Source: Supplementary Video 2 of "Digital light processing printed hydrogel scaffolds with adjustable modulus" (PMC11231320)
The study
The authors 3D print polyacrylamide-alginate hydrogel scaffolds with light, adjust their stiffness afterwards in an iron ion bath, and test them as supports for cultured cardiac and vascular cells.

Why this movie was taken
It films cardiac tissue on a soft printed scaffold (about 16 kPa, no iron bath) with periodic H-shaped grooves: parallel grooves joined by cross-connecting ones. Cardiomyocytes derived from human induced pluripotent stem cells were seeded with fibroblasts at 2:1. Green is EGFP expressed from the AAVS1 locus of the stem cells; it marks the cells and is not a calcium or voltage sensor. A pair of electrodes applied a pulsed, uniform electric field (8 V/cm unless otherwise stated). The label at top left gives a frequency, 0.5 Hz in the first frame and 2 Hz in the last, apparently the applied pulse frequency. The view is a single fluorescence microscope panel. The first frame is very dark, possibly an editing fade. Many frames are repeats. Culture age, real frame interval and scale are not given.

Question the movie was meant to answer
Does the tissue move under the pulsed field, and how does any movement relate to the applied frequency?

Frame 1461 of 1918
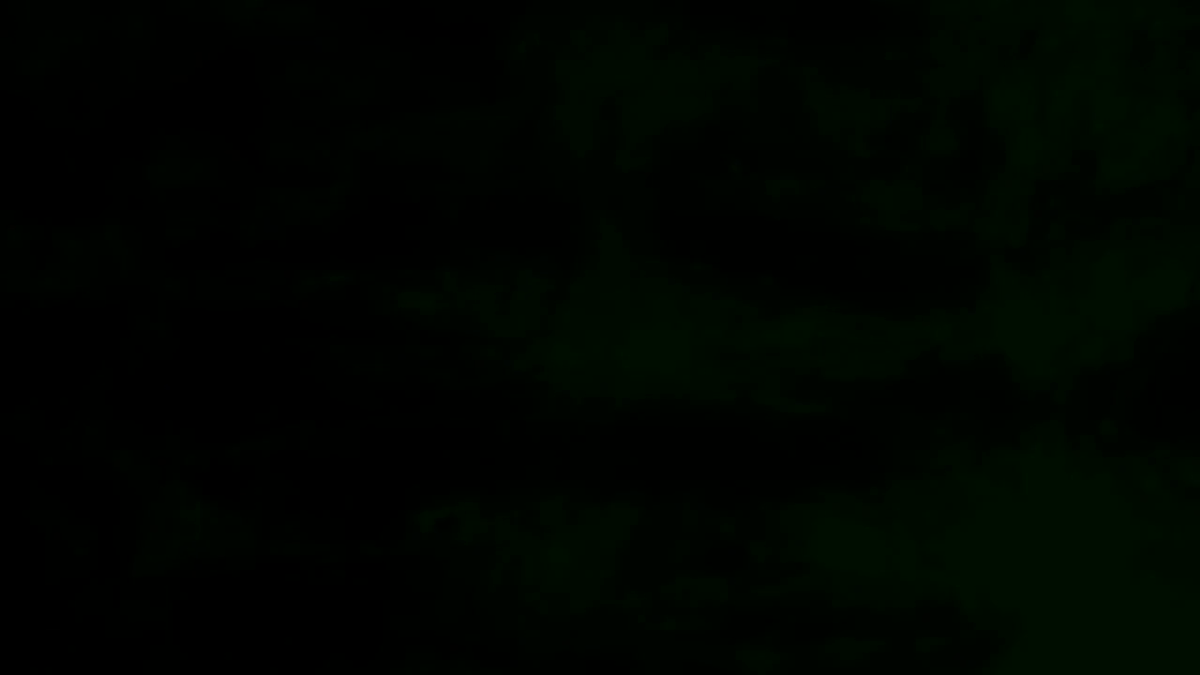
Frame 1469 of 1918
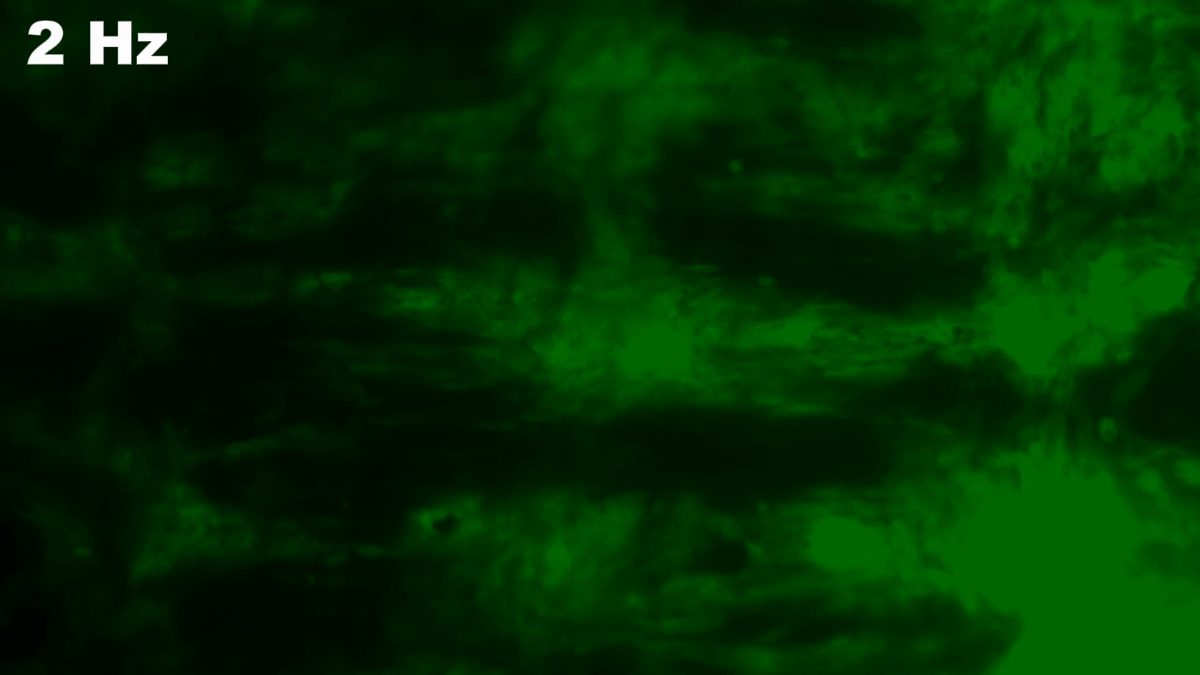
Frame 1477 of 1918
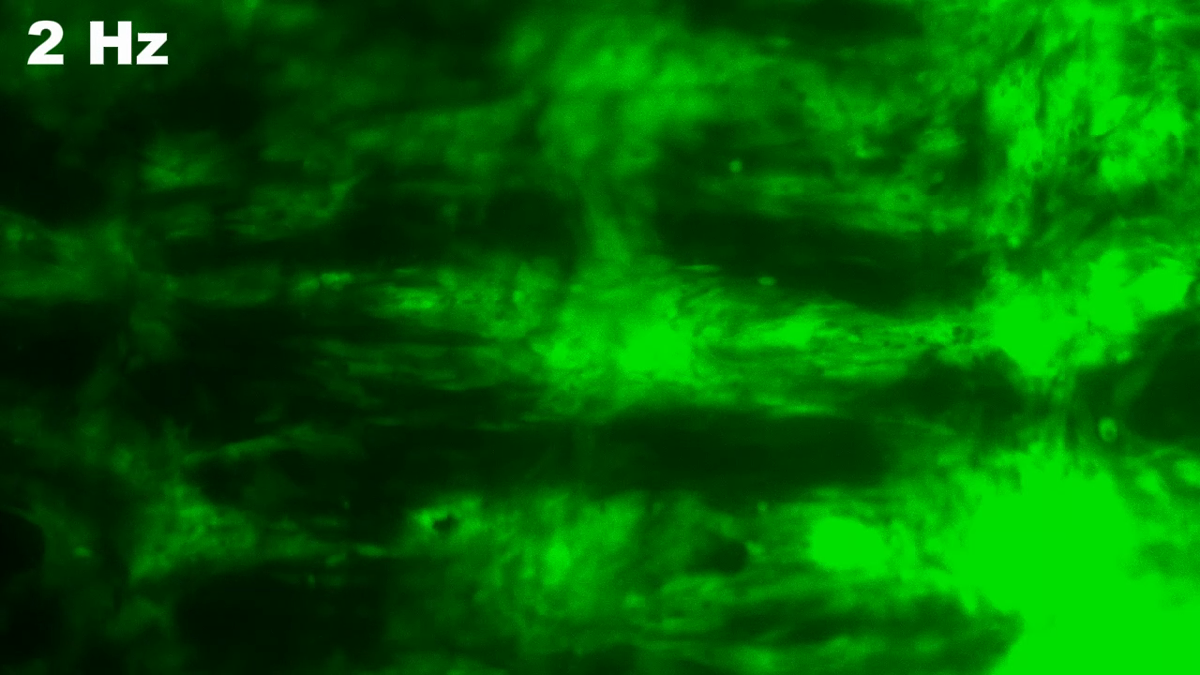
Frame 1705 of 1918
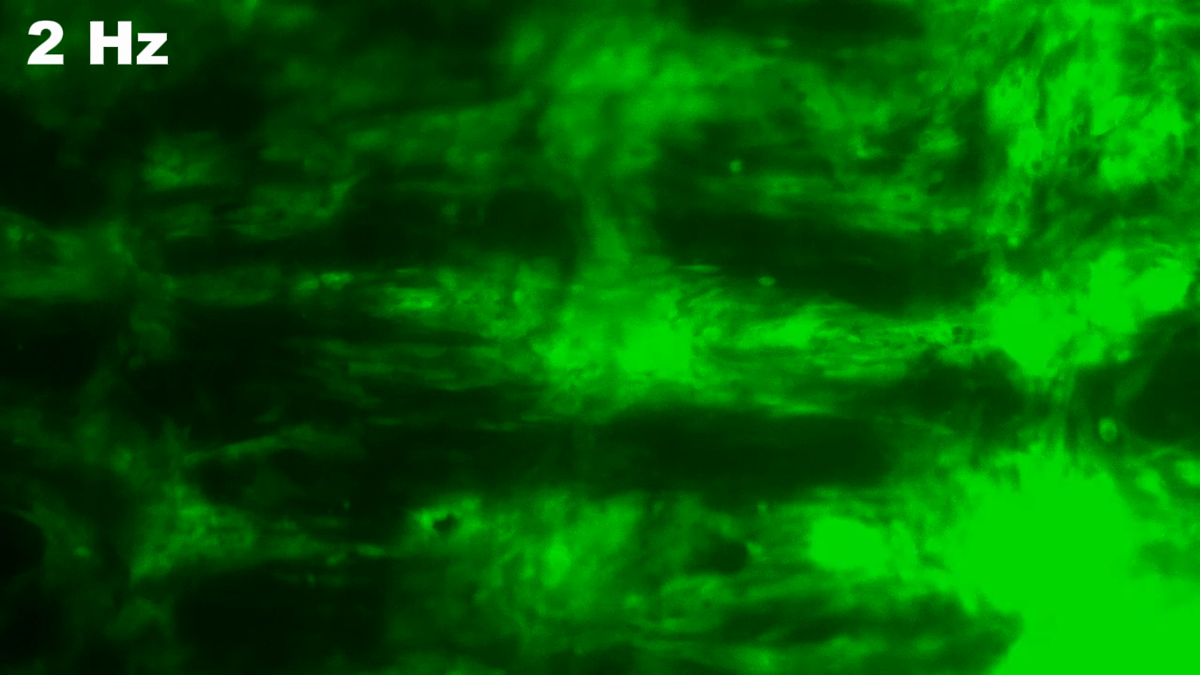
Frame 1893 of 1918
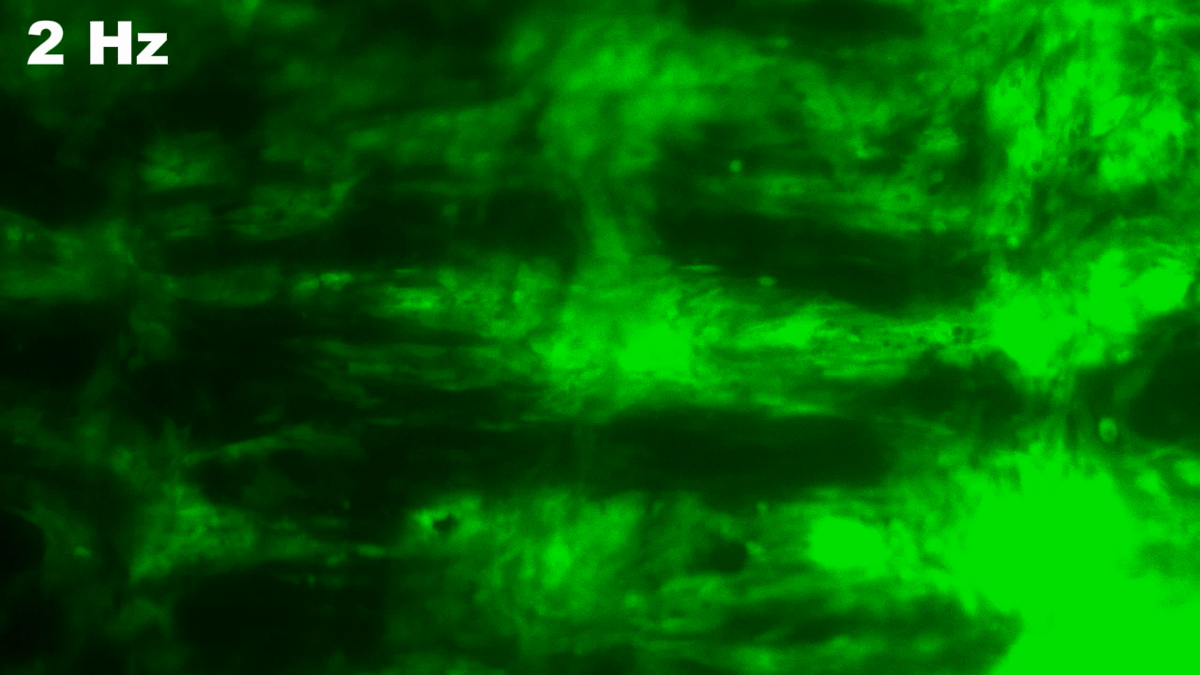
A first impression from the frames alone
Tissue beats at half the labelled rate at 2 Hz: stable two-to-one response. Seen: beats come about 30 frames apart under the 2 Hz label, the same spacing as at 1 Hz, with a flat rest and no small twitch at the expected intermediate pulse. At 0.5, 1 and 1.5 Hz the spacings were about 60, 30 and 20 frames, so one beat per labelled cycle fails only at the top rate. Established: a pulse landing in refractory tissue does not excite it, and failed calcium release can also drop a contraction. Inference: the limit lies between 1.5 and 2 Hz for this tissue and field. The background asks how movement relates to frequency but does not mention this break.

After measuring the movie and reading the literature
Heart tissue beats at half the fastest rate
In one piece of lab-grown human heart tissue, beats match the labelled pulse rate at 0.5, 1 and 1.5 Hz, but in the single 2 Hz clip they come half as often, a failure to keep pace that the authors already report in words.

What cannot be tested comes first: the movie has no pulse trace, unpaced recording, voltage or calcium signal, and only one clip at 2 Hz. The lock between pulses and beats, and its cause, are therefore inferred.

Human stem-cell-derived cardiac tissue on a soft grooved hydrogel was paced at four labelled rates. The first reader said that the last clip, labelled 2 Hz, beats at the 1 Hz spacing. This is correct for 1 of 1 clip, 14 beats.

After removal of a two-level brightness flicker, the main motion component repeats at 0.50, 1.01, 1.51 and 1.00 cycles per 30 frames under labels 0.5, 1, 1.5 and 2. Beat intervals are 59.7, 29.8, 19.9 and 30.0 frames, with scatter below one sampling step. In the 2 Hz clip 67 of 69 measurable tiles have the half rate as dominant peak and none has 2 Hz.

Is there a small beat at the skipped pulse? The signal there is 0.8% of a full beat, and artificial twitches of 10% added to the data are clearly recovered. Against a tighter limit, the same measure in the 1 Hz clip is off by -3.5%, so twitches below about 10% are not firmly excluded.

Artefacts are disfavoured. Sampling resolves 1.5 Hz plainly. The clip is not reused 1 Hz footage. Beats are as brief as in the 1 and 1.5 Hz clips, which speaks indirectly against slowing. The tissue rested between beats at 0.5 Hz, which speaks against spontaneous 1 Hz beating. A stimulator fault cannot be tested.

The best explanation is loss of one-to-one capture between 1.5 and 2 Hz in this tissue. Refractoriness is the likeliest cause from general physiology; failed calcium release remains open, so the first reader's interpretation is partly supported.

The paper already states the main point: contractions followed the field from 0.5 to 1.5 Hz, and at 2 Hz the tissue 'failed to keep pace'. It does not give the ratio in the passages read. Fig. 5, the supplement text and Figs S7 and S8 hold no pacing data. The event is of a routine kind: PMC7841168 uses the onset of, for example, 1:2 capturing to define maximum capture rate in such tissue. What remains new is one number for one preparation. Interest is low.

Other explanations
1. Spontaneous beating near 1 Hz ignoring the stimulator (about 6%). Against: 7 beats in the 0.5 Hz clip with none in between, so the intrinsic rate then was below about 0.5 Hz; rate is within 0.5% of half the label. Not excluded for the later clip: no unpaced recording.
2. Mislabelled clip, stimulator really at 1 Hz or dropping pulses, or reused 1 Hz footage (about 5%). Reuse is rejected: nearest 1 Hz frames differ by 0.0106 against 0.0006 within the clip. The authors' text describes 2 Hz. A stimulator fault is untestable without a pulse trace.
3. Clip slowed twofold (about 3%). Against: equivalent beat width 9.2 frames, versus 9.6 at 1 Hz and 8.8 at 1.5 Hz. Limit: width depends on rate (12.4 at 0.5 Hz), so this is indirect; flicker is no independent clock (may be aliased).
4. Sampling or aliasing (about 1%). 7.5 samples per 30 frames resolves 2 Hz, and resolves 1.5 Hz here.
5. Failed calcium release with each pulse still exciting (about 20% as the cause, inside the main reading). Partial alternans of about 10% or more is excluded; complete or near-complete release failure is not.
6. Subthreshold pulses: the 1.5 Hz clip shows 1:1 (21 beats), and the default field is 8 V/cm; that 2 Hz used the same field is assumed. A rate-dependent threshold rise overlaps with refractoriness.

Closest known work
Nearest: PMC7841168 (opened): hiPSC cardiac tissue paced upward from 1 Hz in steps of up to 0.5 Hz; maximum capture rate is the step before impulses are missed, 'for example, 1:2 capturing'. Same kind of event as a routine readout; differs by optical mapping and a drug question. Left as new: only the half-rate number for this one preparation.
PMC11231320 (opened; source): same movie and break, ratio not given.
PMC12900431 (opened): N:M entrainment in hiPSC-CM spheroids, 2:1 locking discussed, mainly in a model of sinus and ectopic pacemakers.
PMC4718533 (opened): maximum capture rate measured in engineered human tissue.
PMC4498815 (opened): hESC cardiomyocytes capture at 1 Hz, not 6 Hz.
PMC6611624 (opened): trained spheroids follow up to 4 Hz, untrained failed.
PMC11161509 (opened): iPSC heart tubes follow 2 Hz, so the limit depends on the preparation.
PMC5575076 (opened): keeps only stable 1:1 recordings at 1-2.5 Hz.
Opened, nothing relevant found with the words searched: PMC5705709, PMC7511828, PMC10130626, PMC7070090.

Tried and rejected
Mean absolute difference from the median frame: dominated by flicker, unusable. Reused 1 Hz footage: rejected. Twofold slowing: disfavoured by width, indirectly. Tiles dominated by 2 Hz: 0 of 69; power at 2 Hz is a harmonic also seen in the 1 Hz clip. Intermediate twitch: none of about 10% or more; my earlier 3% limit was withdrawn after the 1 Hz control showed a -3.5% offset. Odd-even alternation at 1.5 Hz: none (483 versus 475). Flicker as a clock: inconclusive.

